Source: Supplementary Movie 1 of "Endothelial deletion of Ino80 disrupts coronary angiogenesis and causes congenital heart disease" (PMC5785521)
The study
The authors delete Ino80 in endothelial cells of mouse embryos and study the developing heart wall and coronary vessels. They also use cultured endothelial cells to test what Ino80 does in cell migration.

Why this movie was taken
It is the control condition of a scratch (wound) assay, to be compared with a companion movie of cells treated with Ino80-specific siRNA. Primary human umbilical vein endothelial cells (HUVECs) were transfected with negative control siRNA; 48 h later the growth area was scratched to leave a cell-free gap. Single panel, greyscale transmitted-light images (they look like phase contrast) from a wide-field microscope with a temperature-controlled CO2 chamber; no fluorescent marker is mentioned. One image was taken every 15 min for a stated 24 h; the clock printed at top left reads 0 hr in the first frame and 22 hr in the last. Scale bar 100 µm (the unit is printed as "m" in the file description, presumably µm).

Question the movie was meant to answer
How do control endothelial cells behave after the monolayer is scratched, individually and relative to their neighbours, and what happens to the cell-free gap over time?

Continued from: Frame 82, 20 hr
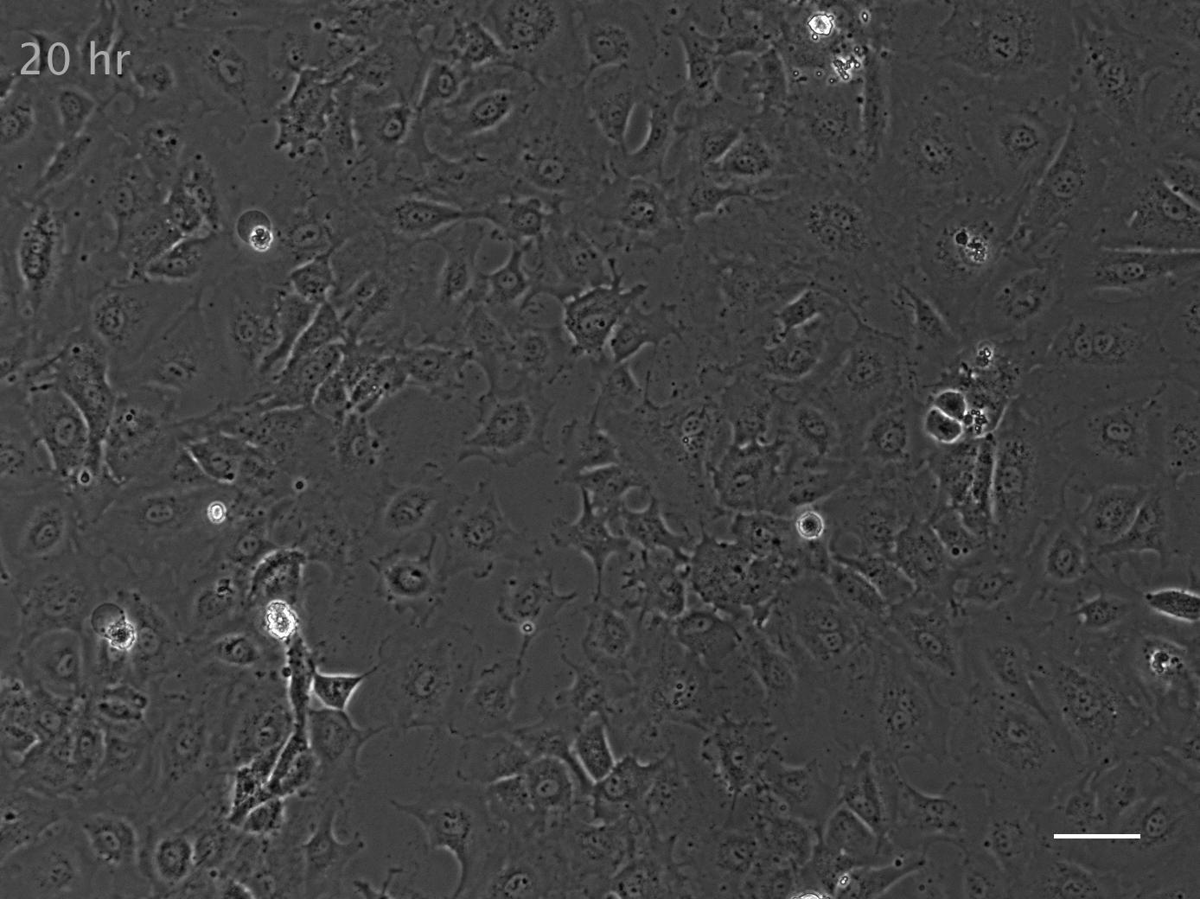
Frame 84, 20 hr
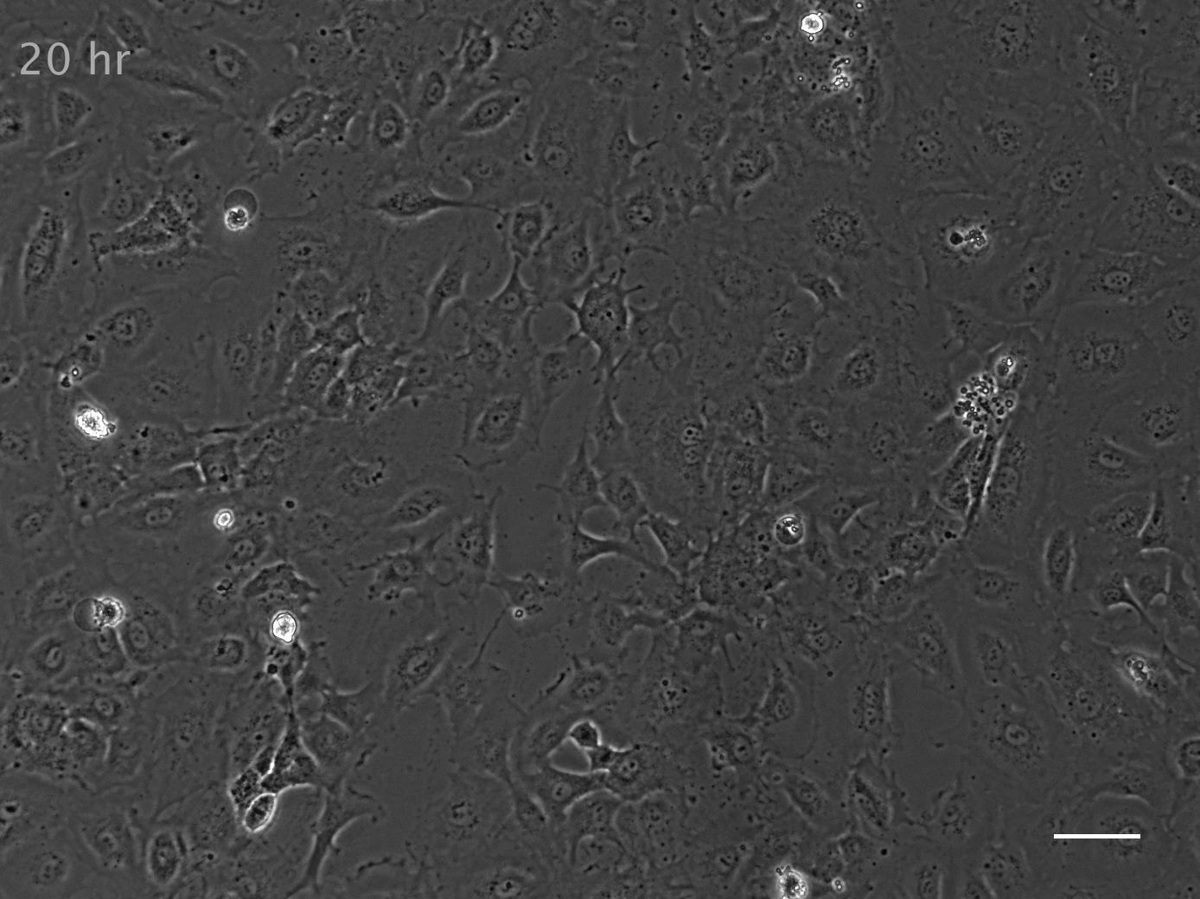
The young junction's cells keep dividing while new deaths strike deeper in both sheets. In the once-lagging sheet, a flat, branched cell becomes a mass of blebs within 15 min, then a compact refractile body by 30. This is the sequence seen earlier in the column, again consistent with apoptotic actomyosin contraction; that earlier body has become smoother without re-spreading. In the compact cluster opposite, the mitotic pair loses its refractile outlines, then a bubbly mass appears beside or among its cells. A daughter or an already dying neighbour could be its source.

The bright, arched cell in the column was probably preparing to divide: it shortens into two small, joined bodies, and flat cells take their place. At the far right, a bright ellipse splits and yields branched cells; below the central space, a contracted cell becomes a probable pair. Another rounds at the column's foot.

Around the central space, cells broaden into arches, but bare patches and a thin tether remain.

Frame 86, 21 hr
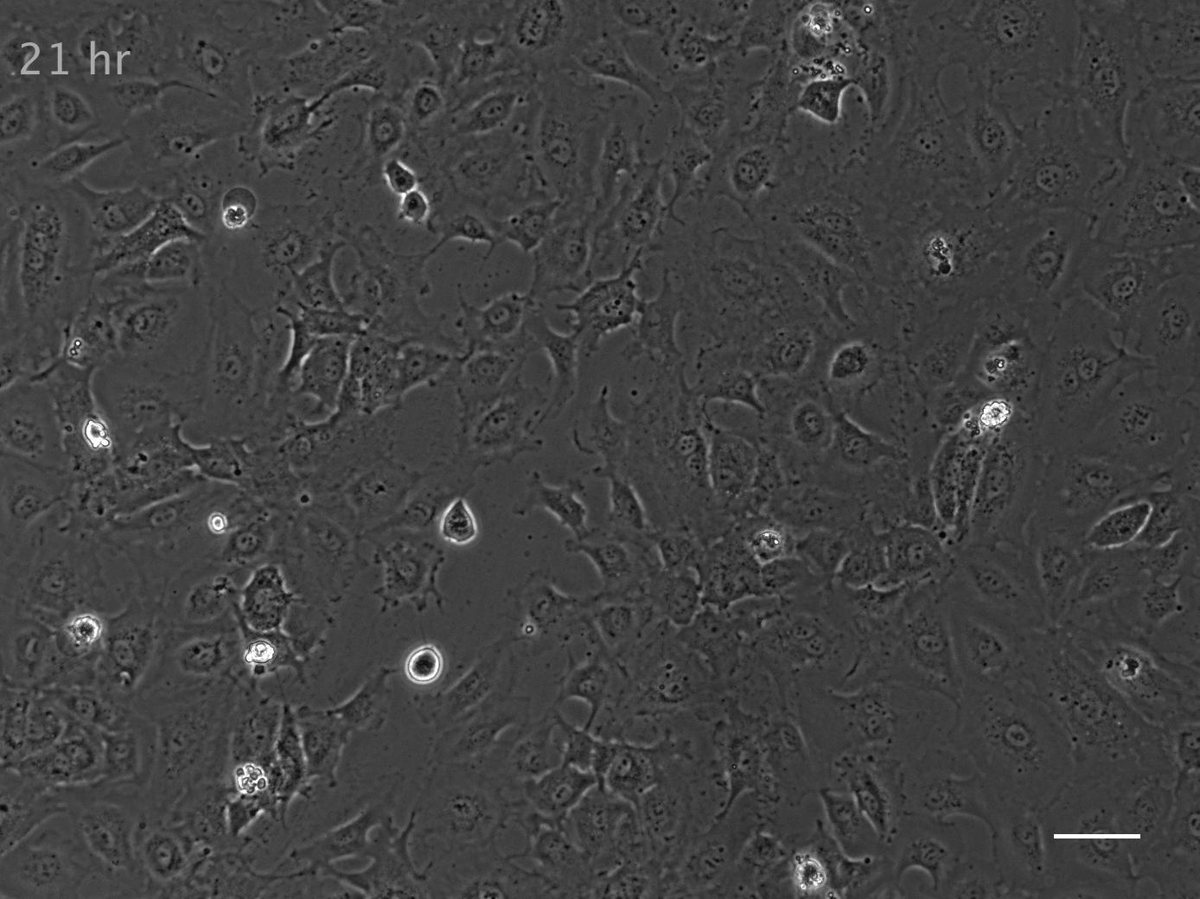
Two border cells give up their hold on the substrate beside the central space, so its lower-left side opens again. Within 15 min one flat cell shortens into a spindle with a long trailing process, then becomes a smooth bright sphere; the other draws up into a refractile teardrop. The smooth sphere suggests mitotic rounding, as adhesions are dismantled and the cortex stiffens, but neither cell has split. The thin tether is also lost, and bare substrate now widens to roughly 0.15 mm or more in places.

In the once-lagging sheet, an elongated cell retracts its process, rounds and yields a touching refractile pair within 30 min. The probable pair below the central space re-spreads, supporting mitosis.

The bubbly mass in the opposite sheet condenses into one compact body within 15 min, strengthening the case for apoptosis. At the column's foot, the rounded cell is replaced by narrow bodies, then a blebbing mass, so I cannot tell whether a daughter or a neighbour is dying.

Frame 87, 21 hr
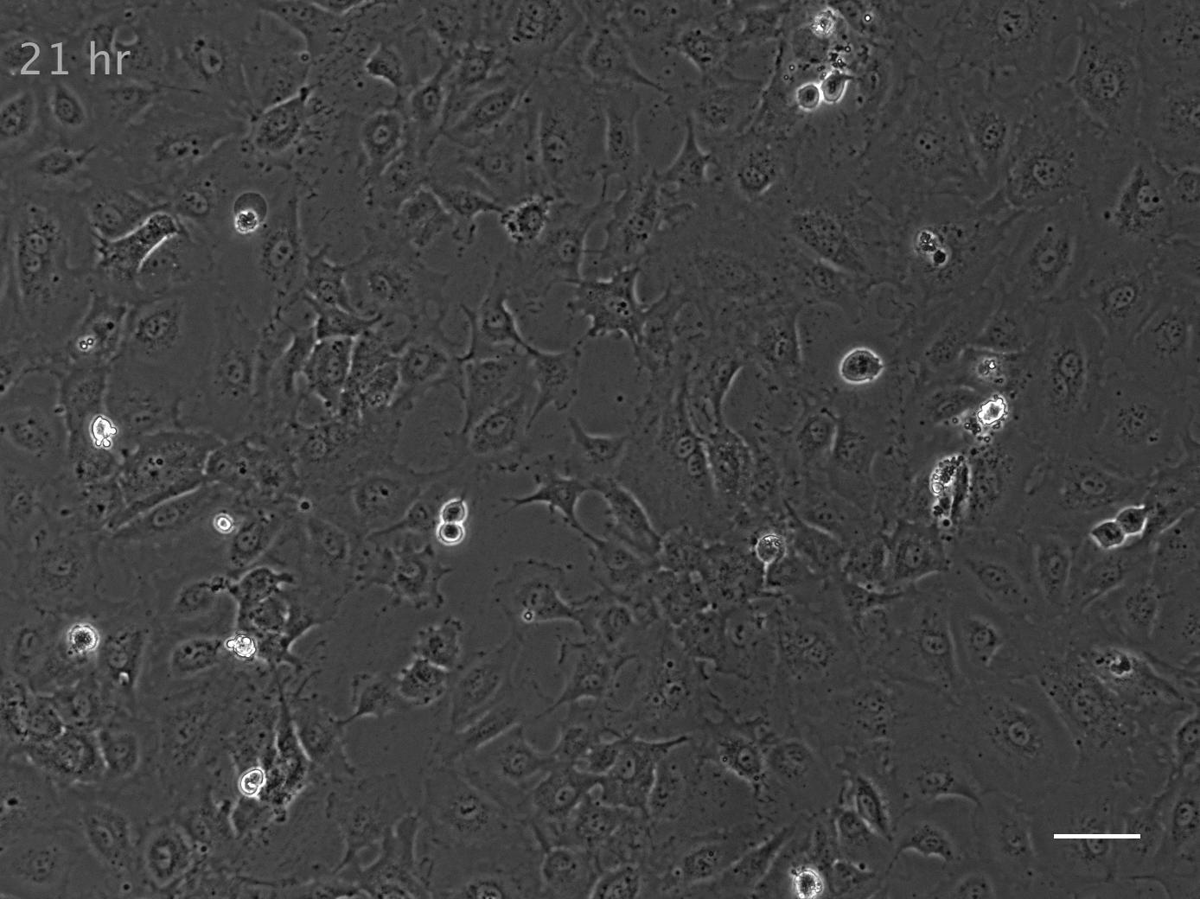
Both cells that let go beside the central space did so to divide, so the new opening there is at least partly a temporary cost of mitosis rather than failed migration. The smooth sphere is replaced by two flattened daughters pressed along a shared border, and the teardrop, which I had left undecided, is now a touching refractile pair. The first daughters' ragged edges suggest that integrin adhesions and lamellae are being rebuilt, but the bare space around them remains about 0.1–0.15 mm wide.

Division also continues deeper in the opposite sheet: an elongated cell at the far right becomes a refractile pair, another near the compact cluster rounds into a bright ellipse, and a contracted cell near the top probably splits. The earlier pair in the once-lagging sheet has re-spread.

The blebbing mass at the column's foot condenses into one smoother body, favouring apoptosis. In the compact cluster, an elongated granular cell becomes bubbly and refractile, probably another death.

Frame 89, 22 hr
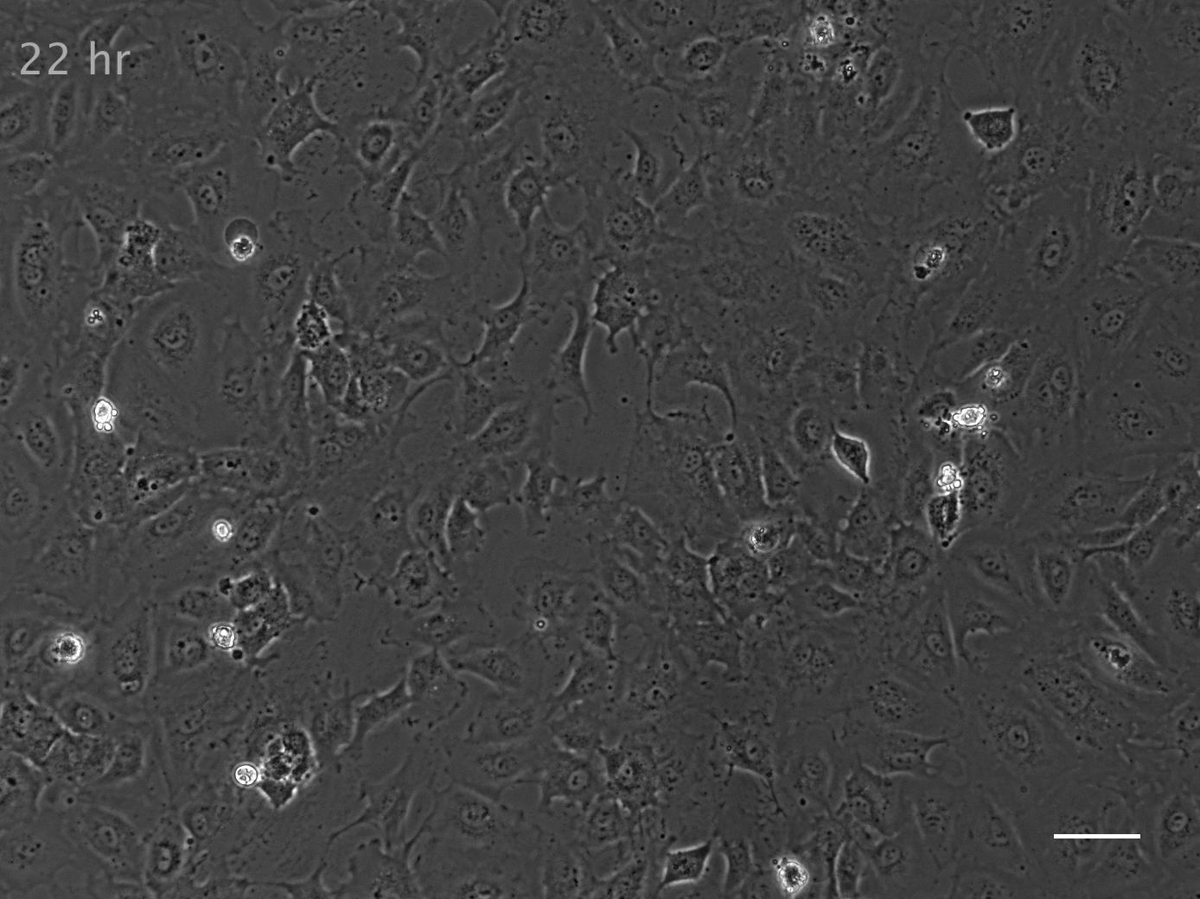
By 22 hr the control endothelial cells cover most of the original gap, but the young junction between them still exchanges attachments. The refractile pair beside the central space starts to flatten within about 15 min and is spread by 22 hr, recovering some of the ground given up for mitosis. Ragged cells now form a low bridge across that space. Above it, other cells draw out into narrow arches with long thin processes, and bare patches up to about 0.1 mm persist on both sides of the bridge, so traction probably still exceeds stable adhesion there.

In the opposite sheet the bright ellipse splits and its daughters apparently re-spread, while the far-right and top pairs also flatten. Three cells contract into bright-edged spindle or angular shapes, but their fate is undecided.

The bubbly cell in the compact cluster condenses into a refractile mass, supporting apoptosis. At the column's foot, a neighbour turns densely granular, possibly the next death.

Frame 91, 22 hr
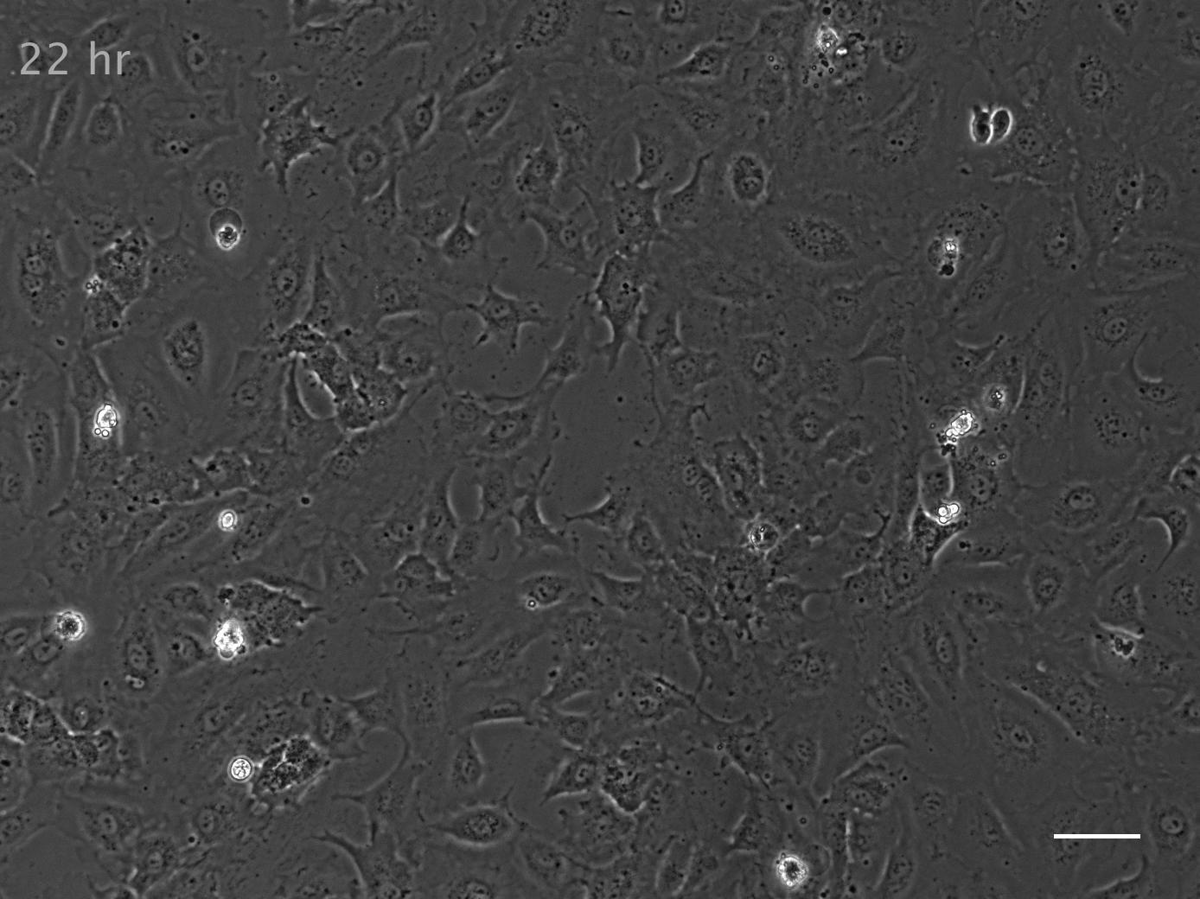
All three contracted cells I left undecided were entering mitosis, so contraction at this stage often precedes division. The spindle-shaped cell in the opposite sheet and the angular cell at the bottom split within 15 min, and their daughters have flattened by 30. The angular cell near the top first rounds into a sphere and then cleaves, leaving two daughters pressed together.

The young junction still does not seal. The low bridge shifts downward and comes apart between its ragged cells, while cells spread over much of the bare patch beneath it. Above, the arched cells draw in their long processes, leaving the central space about 0.1 mm wide and up to 0.2 mm long. Gain and loss there probably reflect new protrusion set against contraction.

The dense granular cells in the once-lagging sheet broaden rather than condense, which weakens my suggestion of a next death. A dark, granular cell in the compact cluster also re-spreads beside a refractile body that persists.

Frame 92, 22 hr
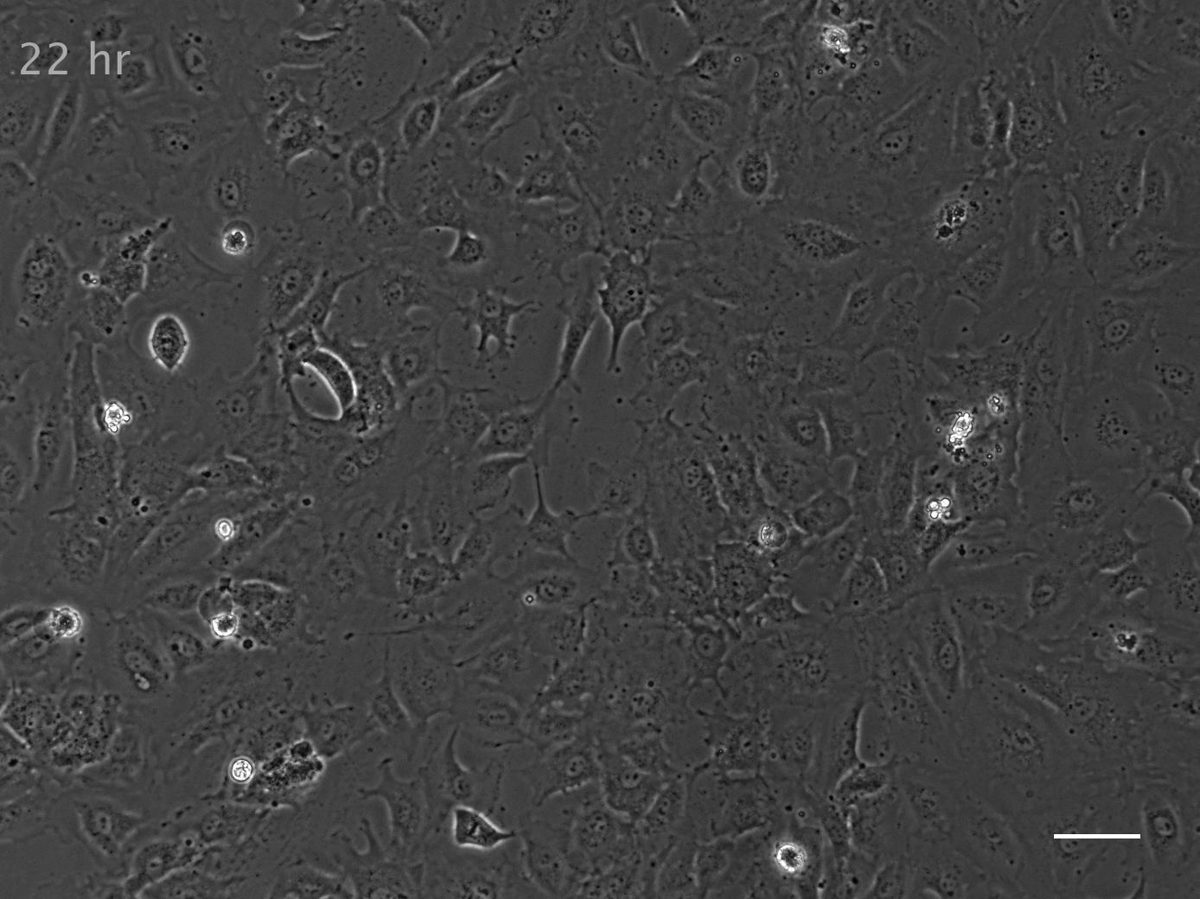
The sheets keep renewing themselves while the young junction stays open. Near the top of the opposite sheet, the two daughters pressed together re-spread into flat cells side by side, confirming division. In the once-lagging sheet, a flat cell draws up into a bright-edged ellipse, probably mitotic entry. A flat cell near the bottom contracts into an angular form that may be doing the same, but neither has split.

In the left-hand cluster, above the column, a ragged, granular cell pulls into a smooth, bright crescent around an oval bare patch roughly 80 µm long that was already open. The arched edge suggests actomyosin tension between few adhesions, though early mitotic contraction would look similar.

At the central space, one border cell narrows into a spindle, another stretches into a stellate form with long processes, and a neighbour flattens broadly below. Gain still offsets loss, leaving about 0.1 mm bare. A refractile body in the compact cluster breaks into small beads, as expected of late apoptosis.

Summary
Endothelial cells close a gap by pushing lamellae onto free substrate, anchoring and contracting, while contacts with neighbours keep the front together. In other scratched HUVEC sheets this needs Rac and remodelling VE-cadherin junctions (PMC5738342); none is labelled here. During the first hour, margin cells mainly spread. By 3 hr cell bodies and following rows were moving, and two largely continuous sheets narrowed a 0.8–0.9 mm gap to about 0.4 mm by 6 hr. By 9 hr the fronts had broken into branched leaders and recesses, with some leaders barely attached. Leaders met around 10 hr, and by 12 hr bridges divided the gap into pockets. Thereafter closure was uneven: bare area shrank until about 14 hr, grew a little again to about 18 hr as bridges thinned and parted, notably around 17 hr, and patches about 0.1 mm wide remained at 22 hr. Divisions appeared from about 2.5 hr, in the front row as well as behind it, and became frequent; daughters usually re-spread within 15–30 min. Probable apoptosis continued alongside. Migration drove most of the early advance, while division probably replenished the sheet.

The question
Control cells advance from both margins mostly as connected sheets, individually extending lamellae or branches while usually touching neighbours. Brief isolation was seen around 10–12 hr, when a leader divided alone in the gap and one daughter was later detached for a short time. The gap closes largely but incompletely: it is open at 0 hr, bridged at 12 hr, reopened locally at 14–17 hr and mostly covered at 20–22 hr. The movie answers clearly that control cells migrate and cover most of the gap. It answers only partly how neighbours coordinate, because tracks, junctions and forces are not shown. It cannot show what Ino80 does without the companion knockdown movie, and one field does not measure variation between experiments.

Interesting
First, mitosis beside the gap can open it. It happened repeatedly: a leader let go around 10 hr, a spread cell rounded around 14 hr exactly where the persistent pocket then opened, and two border cells withdrew and divided around 21 hr. Closure may therefore depend on how quickly daughters re-adhere. The sequence is clear, its net effect uncertain, since neighbours also contracted. Mitotic blockade with cell tracking, plus labelled integrins and VE-cadherin, would test this.

Second, contact did not quiet the cells: those meeting from 10–12 hr were still protruding and breaking links at 22 hr. Junctions may mature slowly, or bare substrate nearby may sustain migration. I am confident of the turnover, not its cause. VE-cadherin imaging with traction measurements or mild myosin inhibition could separate these.

Third, refractile remains persist over flat, living-looking cells, including one in the upper part of the sheet that advanced first, at 17, 20 and 22 hr. Neighbours may engulf dying cells, or debris may simply lie on top. My confidence is low. Caspase and membrane reporters, a pH-sensitive engulfment dye and confocal sections would distinguish them.

